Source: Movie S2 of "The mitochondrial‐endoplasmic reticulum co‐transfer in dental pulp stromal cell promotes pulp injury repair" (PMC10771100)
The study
The authors culture dental pulp stromal cells (DPSCs), injure some with bacterial lipopolysaccharide (LPS) to mimic pulp inflammation, place them with healthy DPSCs, and study mitochondria and cell function.

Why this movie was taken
It is live confocal imaging of a direct co-culture. Healthy DPSCs carry mito-mRFP (red, mitochondria). The other DPSCs, injured with 10 µg/mL LPS, were stained with CFSE (called CFSE-GFP; green, cytoplasm). There is no nuclear stain in the caption. Single narrow panel, both colours merged. The methods give a 15 s observation interval; total time is not stated and no clock or scale bar is visible. The file has 200 frames but only about 42 distinct ones, so many repeat. Human or rat origin is not stated for this movie.

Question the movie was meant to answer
Where are the red-labelled mitochondria relative to the green-labelled cells, and does their position or shape change over time?

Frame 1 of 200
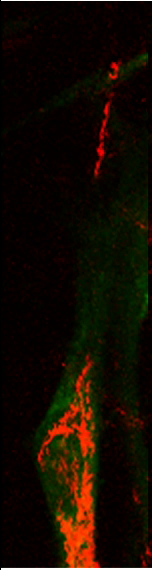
Dental pulp stromal cells are spindle-shaped, fibroblast-like cells whose mitochondria form a tubular network that fuses, divides and travels along microtubules. In this co-culture, mito-mRFP marks mitochondria made by healthy cells, while CFSE, which binds intracellular proteins, marks the cytoplasm of LPS-injured ones. LPS acts through TLR4, and in other cells such inflammatory signalling can impair respiration and raise oxidative stress. Stromal cells elsewhere can donate mitochondria through tunnelling nanotubes, vesicles or gap-junction-dependent contacts, so the movie asks whether healthy-cell mitochondria reach injured cells, and how they behave.

At the start, a dense mito-mRFP network already lies within the outline of an elongated CFSE-positive cell, with branching tubules skirting a mitochondria-poor oval that is probably the nucleus. So extensive a network could instead belong to a healthy cell lying above or below the CFSE cell, or one that picked up leaked dye; a merged single view cannot separate these from transfer. Farther along, a thin, beaded file of mitochondria runs through a zone with almost no CFSE toward a slender CFSE-positive process, where a separate curled mitochondrion overlaps it. The file probably occupies an unlabelled healthy-cell extension, but no membrane marker shows a bridge, and one frame cannot show movement.

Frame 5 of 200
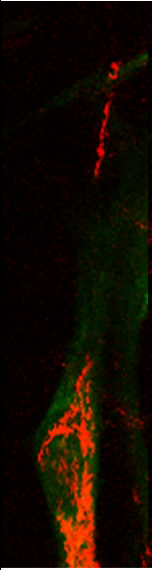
The mitochondria and cells show no visible change here: the network in the elongated CFSE-positive cell, the beaded file and the curled mitochondrion by the slender process all keep their shape and place. These five frames are one image repeated, differing only by compression, so the stillness is not evidence that the mitochondria are stalled. Mitochondria elsewhere, carried by kinesin or dynein, move at tenths of a micrometre per second (300–900 nm/s for dynein-directed transport in vivo, PMC10011603), so a real 15 s step could show displacement.

The static view therefore leaves the earlier alternatives open. A lone mito-mRFP spot sits just outside the CFSE-positive cell's edge; it could be a small mitochondrial fragment in a thin unlabelled process, a released vesicle or debris, and only its later movement could help tell these apart.

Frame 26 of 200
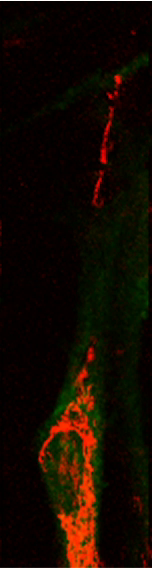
Mitochondria in the thin process have moved along its axis toward the elongated CFSE-positive cell, while the network around that cell's probable nucleus has been remodelled. The CFSE outlines and the slender process stay nearly in place, so drift does not explain the shift. The file's near end has advanced and a gap now splits it into two segments. At the slender process, a compact body and fragments replace the curl, which probably straightened or moved off it. Motor transport along microtubules would explain this axial movement; the gap could be fission, separation of already distinct mitochondria, or part of the file leaving focus.

In the elongated cell, the tubules now form a more continuous arch over the nucleus and a loop above it, consistent with sliding or fusion, and the network's tip extends slightly toward the file. A mitochondria-free stretch still separates the two, so no delivery is visible. The file might even lie in this cell's own extension, too thin to show CFSE. The lone spot has vanished, leaving its identity unresolved.

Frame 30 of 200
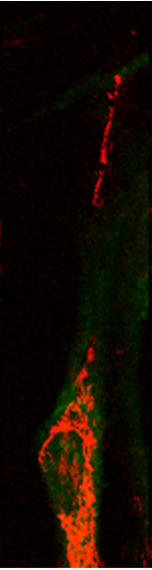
The mitochondria and both cell outlines show no visible change: the two segments of the file, the gap between them, and the network arching around the probable nucleus all keep their shape and place. This is most likely one repeated observation, so it cannot show that transport has paused or whether the gap is a completed fission.

The held view does bear on whose network this is. The mito-mRFP tubules taper with the CFSE-positive cell and bend around its nuclear region, with fainter strands probably lying above or below the nucleus. That close fit favours mitochondria inside this cell over a separate cell stacked on it. A network this extensive would be a lot to acquire by transfer alone, so a healthy cell that picked up CFSE remains a serious alternative, and extensive earlier transfer is not excluded.

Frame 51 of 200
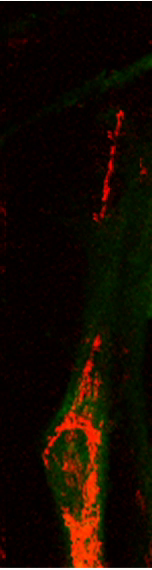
The mitochondrial file has moved as a unit farther along its thin process, away from the slender CFSE-positive process and toward the elongated cell. Its far end has cleared the slender process and moved more than its near end, so the file is shorter and the gap between its segments has closed. The cells shifted slightly sideways, too little to explain this. Motor transport with the trailing mitochondria catching up would fit, though some could have left focus. The closed gap weakens the idea of a lasting fission, but contact does not prove fusion. Departure from the slender process also argues against delivery there.

In the elongated cell, the loop beyond the nucleus has given way to finer strands running toward the tip, probably tubules realigned along microtubules. The flanking arc now looks beaded, from fission, constriction or focus. A mitochondria-free stretch still separates file and network, so no transfer is visible. The change appears in a single step between repeated images, so its speed is unknown.

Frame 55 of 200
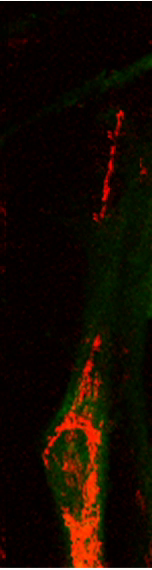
The mitochondria and cells show no visible change: the closed-up file, the mitochondria-free stretch and the network around the probable nucleus all stay as they were. This is most likely the same observation repeated, so it says nothing about whether transport has paused or whether the two file segments have fused.

The held view does sharpen one question, which cell owns the file. Faint CFSE continues from the elongated cell's tapered end across the mitochondria-free stretch, almost to the file's near end, and the file points roughly along that axis. The stretch is therefore probably thin or out-of-focus cytoplasm rather than empty space between cells. That makes it more plausible that the file travels within this cell's own extension, as ordinary transport inside one cell. A neighbouring CFSE-positive cell could also supply the faint signal, and an unlabelled healthy-cell process could lie against it, so donation remains possible but unshown.

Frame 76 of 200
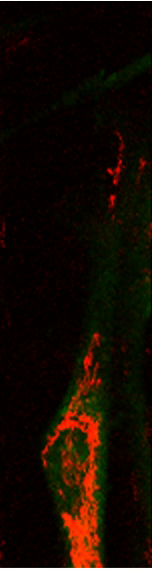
The mitochondrial file keeps travelling along its process toward the elongated CFSE-positive cell, but it is also thinning and breaking up. A short side branch serves as a landmark: if it is the same one, it has moved well along the process while the far end has withdrawn further from the slender CFSE-positive process. The near end has not advanced, so the file is shorter. It is also dimmer and more curved, with a gap before its last fragment. Motor transport with fission or separation would fit, although the weaker CFSE too suggests that focus loss or bleaching accounts for part of the dimming and gaps. The new gap supports earlier caution that contact was not proof of fusion.

The near half has shifted sideways into line with the elongated cell's axis, probably because a flexible process moved. This modestly favours the cell's own extension, without proving it. In the cell, tip strands have rearranged while the perinuclear arch persists. The mitochondria-free stretch remains, so no transfer is visible.

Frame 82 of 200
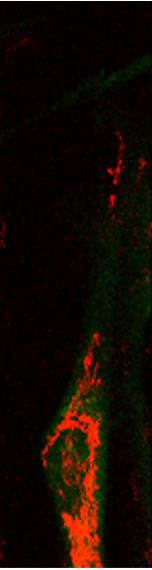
The mitochondria and cells show no visible change: the broken-up file with its side branch, the mitochondria-free stretch and the arch around the probable nucleus all stay as they were. This is most likely one observation repeated, so it cannot show whether the file has stalled or its fragments have truly divided.

The held view does draw attention to a neighbour. Beside the elongated cell runs a second, fainter CFSE-positive band, and a short mito-mRFP element near the file, along with scattered weak spots, overlaps or borders it. If these lie inside that band, the two labels coincide in more than one cell, which could reflect CFSE leaking into healthy cells or transfer before imaging began. They could equally be mitochondria of an unlabelled healthy cell above or below, mostly out of focus. The neighbour also remains a possible owner of the file, so the earlier preference for the elongated cell's own extension should stay tentative.

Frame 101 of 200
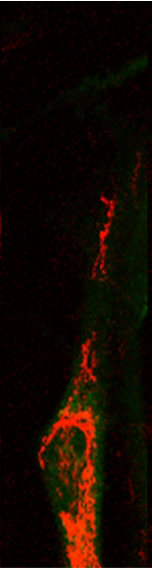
The mitochondrial file has made its largest advance so far toward the elongated CFSE-positive cell. Both ends moved a similar distance while the cell shifted only slightly, so the mitochondria-free stretch is roughly halved. This looks like group transport along a shared microtubule track, although its speed is unknown because the change comes in one step. The file is again bright and nearly continuous, so its earlier dimming and gaps probably owed more to focus than to bleaching or lasting fission. Its near end now splits into two strands, perhaps mitochondria lying side by side.

The file has moved into the zone where faint CFSE previously extended from this cell, which strengthens the case for transport inside its own extension, though an overlying healthy-cell process remains possible. Around the nucleus, the arch is smoother and one flank has thinned to a slender cable, consistent with sliding, fusion or a focus change. File and network remain separate, so no transfer is visible.

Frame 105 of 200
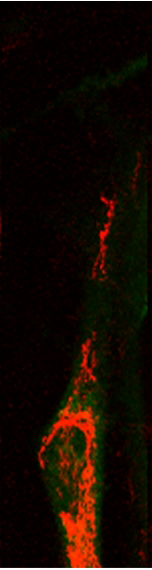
The mitochondria and cells show no visible change: the file with its forked near end, the mitochondria-free stretch and the network around the probable nucleus all hold their shape and place. This is one repeated image, so the stillness does not show that the file has stopped after its large advance.

The held view bears on who owns the file. A dimmer trough separates the elongated cell's CFSE extension from the neighbouring CFSE-positive band, and the file's near end lies on the elongated cell's side of it. That supports transport inside this cell's own extension, at least in projection. One caution remains: a very faint mito-mRFP thread seems to curve from the near end toward the neighbour, and a separate dim strand lies along the neighbour's band beyond the file's far end. If real, these could be thin or out-of-focus mitochondria in the neighbour, or in an unlabelled healthy cell lying against either cell.

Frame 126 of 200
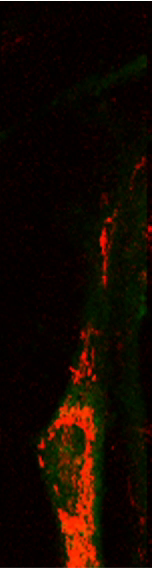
The mitochondrial network flanking the nucleus has come apart: the slender cable seen earlier along one side is now a row of short, separate pieces. The pieces stay bright and keep to the cable's path while the cell outline barely moves, which fits fission, in other cells driven by Drp1 at ER contact sites, though parts leaving focus could also open gaps. The arch and the cable on the opposite side of the nucleus persist, so the fragmentation is local, and nothing here ties it to LPS.

The file's forked near end has become a single strand, while its far part now shows a thick and a finer strand side by side and its far end has faded. The near end advanced only slightly and the network's tip crept toward it, so the mitochondria-free stretch is narrower but still open, and no transfer is visible. A faint, broken thread now runs from the file's far part toward the dim strand by the neighbouring CFSE-positive band. If continuous, both probably share one process, making the neighbour or an unlabelled healthy cell a stronger candidate owner, although the file's near part still lies within the elongated cell's CFSE extension.

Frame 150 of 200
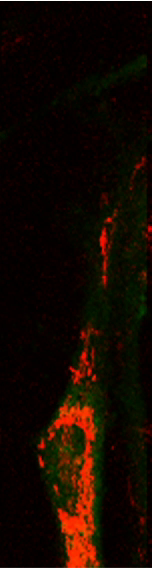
The mitochondria and cells show no visible change: the file with its finer companion strand, the mitochondria-free stretch and the broken row beside the nucleus are all held. Even the faint background speckle is the same, so this is one repeated image, and the stillness does not mean that transport or fission has stopped. The companion strand could be a second mitochondrion lying alongside, a loop or a branch.

The slender CFSE-positive process, with no clear mitochondria in it now, offers a useful comparison. CFSE can be present without an obvious mito-mRFP network, so the elongated cell's dense network is unlikely to be dye bleed-through. Only a thin, dim part of that process is in view, however, so it cannot tell us whether its cell received mitochondria, or how the elongated cell came to hold both labels.

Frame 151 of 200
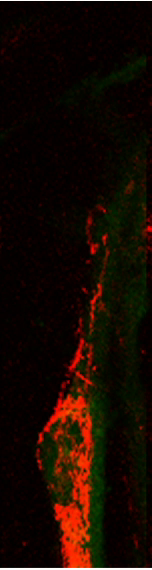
The mitochondria now span nearly the whole former mitochondria-free stretch: a thin, beaded chain runs from the elongated cell's network almost to a curled element at the far end. Advance of the file, outward extension of tubules from the network, or both could have closed it. Because this comes in one step, a focus shift or skipped time could also have revealed mitochondria already there. Close alignment shows neither fusion nor transfer.

Beside the nucleus, the upper part of the broken row has rejoined the arch while its lower pieces stay separate, so some earlier gaps were refused or were focus effects.

The mitochondrial network has also slid sideways relative to CFSE, by roughly a tenth of the elongated cell's width. Mitochondria on one flank now overhang the CFSE edge, and the other flank has a wider CFSE margin. So uniform a slide more probably reflects a mismatch between the two channels than mitochondria crossing into another cell. Allowing for it, the network fits the CFSE outline about as well as before and the chain falls within this cell's extension, although overlapping cells are not excluded.

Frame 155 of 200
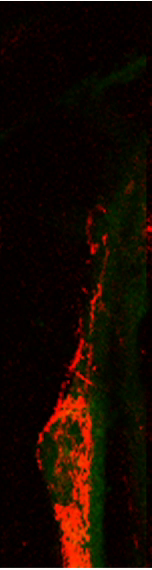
The mitochondria and cells show no visible change: the chain, the curled element at its far end and the network around the probable nucleus all hold. This is one repeated image, so it cannot show whether the chain is stable or still moving.

The held view refines one point: near the network, the chain is not a single file but two roughly parallel strands, with a short, oblique mitochondrion lying between or across them. If all three share a cell, its extension there is a tapering arm of cytoplasm with room for several mitochondria abreast, rather than a thin tunnelling nanotube. Farther out, the single strand could lie in a narrower process.

Ownership stays unsettled. The mitochondria-poor CFSE margin beside the network looks like an adjoining cell, but with the channels probably mismatched here it cannot be counted as evidence for one. Weak CFSE also fills the probable nuclear region; CFSE labels nuclear as well as cytoplasmic proteins in other cells (PMC6446909), so this fits one double-labelled cell, although a CFSE-positive cell lying above or below would look similar.

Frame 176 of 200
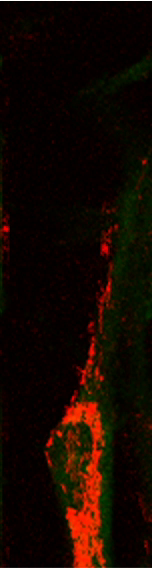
The mitochondria in the thin extension have rearranged without a clear net advance. The chain is straighter, and its half nearer the elongated cell now looks like a thicker bundle, while the curl at the far end has given way to a compact body and fragments lined up with the process. The oblique mitochondrion is no longer distinct and may have swung into line. Sliding along parallel microtubules probably explains this, though refocusing could also contribute. The slender CFSE-positive process and the elongated cell shifted sideways together, so that movement is field drift.

Around the nucleus, the arch has separated from the pieces on the outer flank, leaving a few isolated mitochondria; its rejoining was therefore temporary or a focus effect. The mitochondria on the opposite flank remain densely packed.

The chain still follows the edge of the CFSE band, but the mitochondria as a whole remain offset from CFSE toward that side, a little less than before. Its place on the edge is therefore no guide to which cell holds it. Farther along the band a faint mito-mRFP thread ends in a spot, and no crossing between cells is visible.

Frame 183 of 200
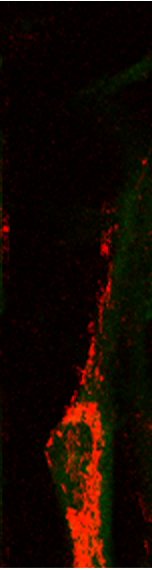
The mitochondria and cells show no visible change: the chain in the thin extension, the compact body at its far end, and the arch and isolated pieces around the probable nucleus all hold. Even the faint background speckle matches, so this is one repeated image, and it cannot show whether transport has paused or whether the separated pieces have finished dividing.

The held view shows how little the cell edges can settle about ownership. On the nucleus's outer flank the isolated mitochondria sit right along the angular CFSE edge, while on the opposite flank CFSE extends beyond the dense network. A single sideways mismatch between the channels would produce both at once, so neither needs an adjoining cell. One double-labelled cell remains the simplest reading of the broad overlap, but two overlapping cells with similar outlines would look alike in this projection. How the labels came together remains unknown, and no transfer is visible.

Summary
Dental pulp stromal cells distribute mitochondria along microtubules in long processes and reshape them by fusion and fission. From frame 1, a dense mito-mRFP network lay within the outline of an elongated CFSE-positive cell, while a separate mitochondrial file occupied a thin process beyond it. Over frames 1–51 the file left the slender CFSE-positive process, and by frame 101 it had moved as a group into the elongated cell's faint CFSE extension, probably by motor transport. By frame 126 mitochondria on one flank of the nucleus had broken into pieces, while the arch and opposite flank persisted. At frame 151 a beaded chain nearly bridged file and network, though a focus change or skipped time may have contributed. By frame 176 the chain had straightened and thickened. The movie holds only eight images, each repeated for 25 frames. If they are consecutive 15 s observations, it spans just under two minutes. The file's near end advanced about 1.4 nuclear lengths between frames 1 and 126; with an assumed 15–20 µm nucleus that is roughly 0.3–0.4 µm/s, within the 300–900 nm/s reported for dynein-directed mitochondria in vivo (PMC10011603). No scale bar or clock confirms this.

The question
The movie answers this partly. Mito-mRFP mitochondria overlap the elongated CFSE-positive cell in projection from frame 1, mainly around its probable nucleus, while the file begins outside it. Position and shape do change: the file approaches the cell (frames 1, 51, 101), mitochondria fragment beside the nucleus (126), and a near-continuous chain forms (151–200). Whether the mitochondria are inside the injured cell is not settled, because one merged view without membrane markers cannot exclude overlapping cells or leaked CFSE. In the last two images the mitochondria are offset sideways from CFSE on both flanks, probably a channel mismatch, so fine edge relations there say little about ownership. No mitochondrion is seen crossing a cell boundary, so the movie shows movement and close association, not transfer. Without a matched uninjured co-culture, LPS effects cannot be judged.

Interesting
First, the file moved as a group, with net travel toward the elongated cell body. A file also approaches a CFSE-positive cell in Movie S1 (5 µg/mL LPS), whereas small mitochondrial clusters in a thin process of DPSCs imaged alone (Movie S4) stayed almost in place. That is one field each, so it shows recurrence, not an LPS effect. The movement could be dynein-driven return within one cell, or movement toward a recipient. I am fairly confident of the movement, but not of its cause. Membrane labelling, photoactivated mitochondria, EB3 comets for microtubule polarity and dynein inhibition would test it.

Second, fragmentation was confined to one flank of the nucleus, and some gaps later closed before reopening. This could mean local fission and fusion, perhaps at ER contacts, or focus shifts. My confidence is moderate for the change and low for the mechanism. Fast z-stacks with Drp1 and ER markers would help.

Third, the elongated cell carried an extensive mito-mRFP network from the start, whereas the visible part of the slender CFSE-positive process kept no clear network. Cells may differ through earlier transfer, dye leakage or overlap. The difference is clear, its cause unknown. Genetically encoded cytoplasmic labels, donor-specific mitochondrial DNA and imaging from first contact would separate these.

